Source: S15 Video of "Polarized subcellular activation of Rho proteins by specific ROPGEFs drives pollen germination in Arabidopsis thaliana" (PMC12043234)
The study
The authors film pollen grains in vitro on solid germination medium and ask how ROP GTPases (molecular switches of the Rho family) and their activators, the ROPGEFs, take part in pollen germination, the process by which a grain forms a tip-growing pollen tube. They use fluorescent fusion proteins, mutants and biosensors.

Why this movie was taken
ROP1 is one of the ROPs expressed in pollen, and its location during germination had not been reported in detail. The grains carry ROP1 fused to the yellow fluorescent protein mCitrine, under ROP1's own promoter (label Rop1p::mCit-ROP1). Yellow shows where the ROP1 protein is, whether active or inactive; it does not report ROP activity. Single panel, confocal fluorescence, one grain in view with parts of neighbouring grains. Frames are 30 s apart; the printed clock runs from -15.0 to 5.0 min, relative to a reference time chosen by the authors. Scale bar 10 µm.

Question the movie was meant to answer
Where is ROP1 in the pollen grain, and does its distribution change over the course of the recording?

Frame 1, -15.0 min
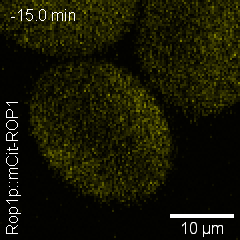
The pollen grain is a large vegetative cell enclosing the sperm, and to germinate it must choose one site in its wall, soften or breach it there, and push out a tip-growing tube. ROP GTPases help set such sites. In general, a ROP carries a lipid anchor and cycles between a GDP-bound form, which GDI proteins can hold in the cytosol, and a GTP-bound form at the plasma membrane, produced by ROPGEFs. In growing tubes, active ROP at the apex directs actin and exocytosis. The experiment asks whether ROP1 itself gathers at a patch of the grain periphery, and when.

At this point the grain is intact, with no bulge or tube, and ROP1 is spread through its cytoplasm. The mCit-ROP1 signal is weak and grainy, fills the cell and traces no sharp line at the plasma membrane, so most of the protein is probably in a soluble or internal-membrane pool. It is somewhat stronger in a broad band along the flank near the neighbouring grain and on the opposite flank, and weaker in the middle, where the vegetative nucleus or another organelle may exclude it. The bands could simply reflect where cytoplasm is densest; they are too diffuse to call a polar domain.

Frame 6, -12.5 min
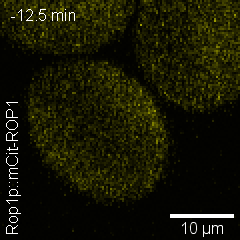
The grain is still ungerminated, and ROP1 has not moved to a defined site over these 2.5 minutes: the outline shows no bulge, and mCit-ROP1 still fills the cytoplasm without a membrane line.

The flank facing the neighbouring grain stays the richest in ROP1 throughout, so this unevenness is a real feature of the cell rather than detector noise. A freely soluble protein of this size should even out across a grain within about a minute, faster if the cytoplasm streams. A lasting excess therefore suggests either that organelles such as the vegetative nucleus and storage bodies leave more cytosol there, or that some ROP1 is held on internal membranes; a free cytosolic marker would separate the two. The signal looks slightly tighter against that edge now, but the difference is within the frame-to-frame flicker, so it is not yet evidence of recruitment by ROPGEFs.

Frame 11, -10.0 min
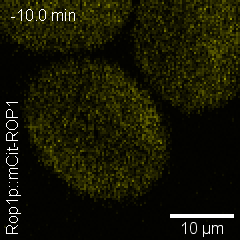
The grain is still ungerminated and ROP1 has not collected at the plasma membrane. mCit-ROP1 fills the cytoplasm, the outline stays smoothly oval, and the two flanks remain richer than the middle. The apparent tightening against the neighbour-facing edge noted at -12.5 min did not build up: that signal is now a diffuse zone a few micrometres deep, and its brightest part varies from frame to frame.

This weakens the case for a membrane domain here so far. ROPGEF-driven recruitment would be expected to give a thin cortical patch that stays put and strengthens, whereas a deep, loosely bounded zone fits ROP1 in cytoplasm, or on internal membranes, packed between organelles that shift slightly. Most ROP1 is therefore probably still in an internal pool, perhaps partly GDI-bound. Because the tag reports location only, a small active fraction at the membrane could be present but hidden by this pool. If this flank is the future germination site, nothing in ROP1's distribution yet marks it clearly.

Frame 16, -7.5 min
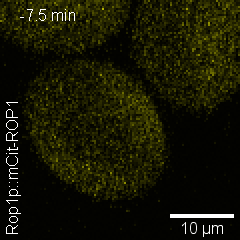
The grain has still not germinated, and ROP1 has not visibly redistributed in these 2.5 minutes. mCit-ROP1 remains throughout the cytoplasm, in excess along the neighbour-facing flank and more weakly along the opposite one, and the outline shows no bulge. The richer zone by the neighbour is still several micrometres deep and fades inward. Its brightest part shifts along the flank between frames without building up, so no stable membrane patch has formed.

The zone has now lasted 7.5 minutes without sharpening, which fits a standing arrangement of cytoplasm and organelles better than progressive recruitment to the membrane. The adjacent grain is also uneven, with its strongest signal well inside the cell, so uneven ROP1 need not mark a germination site. In other work, cytoplasm and secretory vesicles gather near the future site before a tube emerges, so this flank could still be prepared for germination; ROP1's location alone cannot show that.

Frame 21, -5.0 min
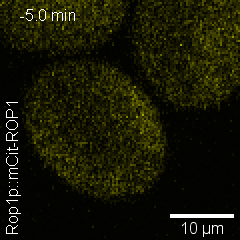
The grain remains ungerminated, and ROP1 is still mostly in an internal pool: mCit-ROP1 fills the cytoplasm, no line marks the plasma membrane, and the outline has no bulge. ROP1 looks more concentrated along the neighbour-facing flank now, but a similar local peak at -7.0 min was gone 30 s later, so this one cannot yet be called accumulation.

The present peak is a short streak lying slightly inside the cell edge, with dimmer signal between it and the boundary. ROP1 anchored in the plasma membrane should instead be brightest at the edge itself. The streak is more likely a strand of cytoplasm or a cluster of internal membranes passing through the optical section, perhaps moved by streaming, though photon noise in so weak a signal could produce part of it. Recruitment by ROPGEFs would become the better explanation if the signal reached the edge and stayed there over several frames.

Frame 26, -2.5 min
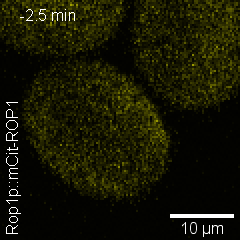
The grain is now shifting ROP1-bearing cytoplasm toward one part of its edge, the stretch of the neighbour-facing flank just beyond the closest contact. The mCit-ROP1 excess, which lay slightly inside the cell at -5.0 min, reaches close to the boundary by -4.5 min. Signal along this stretch is about one fifth above its level from -10.0 to -5.0 min in every frame since, though it is looser at -3.0 min, while the rest of the flank is unchanged. That persistence meets part of the test set earlier and makes noise alone an unlikely explanation.

The zone is still a few micrometres deep with no thin membrane line, so dense cytoplasm or secretory membranes moving toward the cortex explain it at least as well as ROPGEF recruitment; both could be happening. The edge there also lies roughly half a micrometre farther out. The opposite side has not followed it, so the grain has lengthened slightly along this axis and early wall yielding under turgor is more likely than a shift of the whole grain, although the change is small. No distinct bulge or tube has formed.

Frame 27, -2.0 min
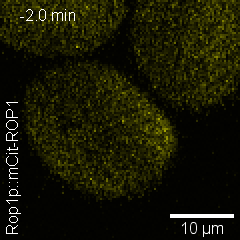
The grain is probably beginning to germinate: the part of the neighbour-facing flank where ROP1 had gathered now pushes outward, giving the oval a blunt corner. The edge there advances about 1 µm in 30 s, faster than the roughly half a micrometre noted earlier. The opposite side stays nearly in place, so almost all of the advance is lengthening of the grain rather than movement of the whole cell. Together with the sharper contour, this points to local yielding of the wall under turgor. It must persist to count as a bulge.

mCit-ROP1 is now stronger beneath this corner than along the rest of the flank, and the centre of the excess has moved toward the corner. Since the excess lay near this stretch from about -4.5 min, ROP1 enrichment precedes the clear shape change, which fits a role in marking the site but does not prove it. The zone is still several micrometres deep without a membrane line, so ROP1-rich cytoplasm or secretory vesicles filling the corner could account for much of it, with or without ROPGEF recruitment.

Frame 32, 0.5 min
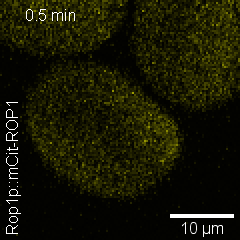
The grain is now germinating: the corner seen at -2.0 min has persisted and become a low, rounded bulge, so local wall yielding is a better explanation than movement of the whole grain. Its edge has advanced by somewhat under 1 µm in 2.5 minutes. The opposite side follows by about a quarter of a micrometre, so net lengthening is only about 0.2 µm per minute. The contour now flattens between the bulge and the neighbour-facing flank. This is slow compared with established Arabidopsis tubes, which usually extend by micrometres per minute, and it fits the slow bulging phase reported before rapid tip growth (PMC4404733); probably turgor is still stretching a freshly loosened wall. The authors' time zero falls here and may mark this emergence.

ROP1 stays enriched in the bulge in every frame and moves outward with it, while the flank behind becomes less distinct. The enrichment has not clearly intensified. At 0.5 min the signal looks brighter near one side of the bulge edge, but it peaks one to two micrometres inside the boundary and is no thinner than before. It is therefore not evidence of ROP1 at the plasma membrane; most signal fills the bulge, as expected if cytoplasm and secretory vesicles enter it too.

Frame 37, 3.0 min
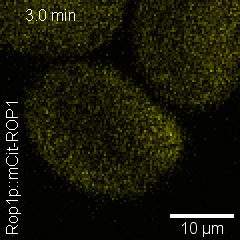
The grain keeps its bulge and enlarges it only slowly. Over these 2.5 minutes the bulge edge advances by about 0.4 µm. The opposite side hardly moves, so most of this is real lengthening, at roughly 0.15 µm per minute. Germination has therefore not yet become steady tip growth. Probably the wall at this site is still resisting turgor, or secretion is not yet delivering enough new membrane and wall material to sustain a tube.

ROP1 stays enriched in the bulge throughout and stands out more clearly from the grain interior from 2.0 to 3.0 min. The bulge itself has not become brighter; the interior has dimmed by about a tenth, perhaps because organelles or a vacuole displace cytoplasm there. The strongest signal varies between positions near the edge and deeper in the bulge, and no membrane line persists. Lasting enrichment several micrometres deep fits ROP1 carried in packed cytoplasm or secretory vesicles, with any ROPGEF-recruited membrane pool still unresolved beneath it.

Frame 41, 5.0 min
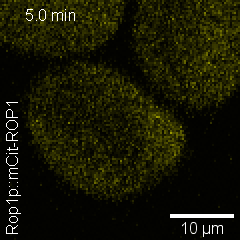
The grain ends the recording in early germination, with a low bulge and no tube. Its slow enlargement has almost stopped: the bulge edge moves out by no more than about 0.2 µm in these 2 minutes, the opposite side shifts about as far in the same direction, and the grain's length along this axis does not increase. The bulge also keeps its rounded shape. Probably the wall there is resisting turgor before sustained secretion supports tip growth, although two minutes is too short to tell a pause from an arrest.

ROP1 remains enriched in the bulge in every frame. mCit-ROP1 fills a zone several micrometres deep, with its brightest points changing place and no lasting membrane line. Over the movie, then, ROP1 goes from a broad, uneven cytoplasmic distribution to enrichment at the emergence site, beginning shortly before the bulge is recognisable. That fits a role in germination, but ROP1 carried in accumulating cytoplasm or secretory vesicles would look similar. A free cytosolic marker and an activity sensor would be needed to separate this from ROPGEF-driven recruitment.

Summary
A pollen grain germinates by choosing one site, loosening its wall there and letting turgor push out a bulge that secretion must then turn into a tip-growing tube. In general, ROPGEFs activate ROPs at the plasma membrane, and active ROP directs actin and exocytosis.

From -15.0 to about -5.0 min this grain stayed oval. ROP1 filled its cytoplasm, with a lasting, diffuse excess along the flank facing the neighbouring grain and a weaker one opposite. From -4.5 min ROP1 at one stretch of the neighbour-facing edge rose by about a fifth and stayed raised. At -2.0 min that stretch advanced about 1 µm and formed a blunt corner, which had become a low bulge by 0.5 min. The grain then lengthened by only about 0.2 µm per minute until about 3.5 min and hardly at all afterwards, with no tube. ROP1 stayed enriched in the bulge, several micrometres deep, while the rest of the flank and the opposite flank dimmed somewhat. Total signal in the grain changed little, so ROP1 was redistributed rather than newly made or bleached. Probably the wall yielded locally while ROP1-bearing cytoplasm or secretory vesicles filled the site, but steady tip growth had not begun. A slow bulging phase before rapid tip growth is known in Arabidopsis pollen (PMC4404733).

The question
The movie answers this largely. ROP1 is throughout the cytoplasm of the ungerminated grain, uneven but without a sharp membrane domain (-15.0 and -10.0 min). Its distribution does change: it becomes enriched at the future emergence site from -4.5 min, in every frame to -2.5 min, is centred on the corner at -2.0 min, and fills the bulge at 0.5 and 5.0 min. Enrichment therefore begins about two and a half minutes before the clear shape change, although the edge may already have been yielding slightly by -2.5 min. No membrane patch is seen: even averaged over several frames, ROP1 peaks one to two micrometres inside the edge. In the same paper's movie of GEF8, a thin bright patch at the cell edge is obvious before germination, so an equally strong ROP1 patch should have shown; a weaker one could be hidden by the cytoplasmic pool. The tag cannot show activity, and this is one grain.

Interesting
1. The bulge forms at one end of the flank that was ROP1-rich from -15.0 min. Cytoplasm may be polarised well before ROP1 concentrates, or the overlap may be chance, since the opposite flank was also richer. In other work, vesicles gather beneath the emergence region about 3 to 20 min before germination (PMC4404733), which would fit ROP1 carried on or among them. Confidence is low to moderate. Co-imaging a free cytosolic marker and a vesicle marker in many grains, from hydration onward, would test it.

2. The edge advances about 1 µm in 30 s at -2.0 min, nearly all of it real lengthening of the grain, then slows several-fold. A weakened wall may yield suddenly to turgor and then resist until secretion catches up. Confidence is high for the slowing in this grain and low for the cause. Outlines with a wall stain, combined with osmotic shifts or blocked exocytosis, would test it.

3. The bulge emerges beside the neighbouring grain, just beyond the closest contact. Contact or local humidity could bias the site. A pre-existing aperture is another possibility, but Arabidopsis tubes are reported to break directly through the outer wall (PMC4404733), and mutant pollen without apertures is still fertile (PMC8294094), so an aperture is not required. Confidence is very low from one grain. Comparing isolated with touching grains, with apertures labelled, would separate these.

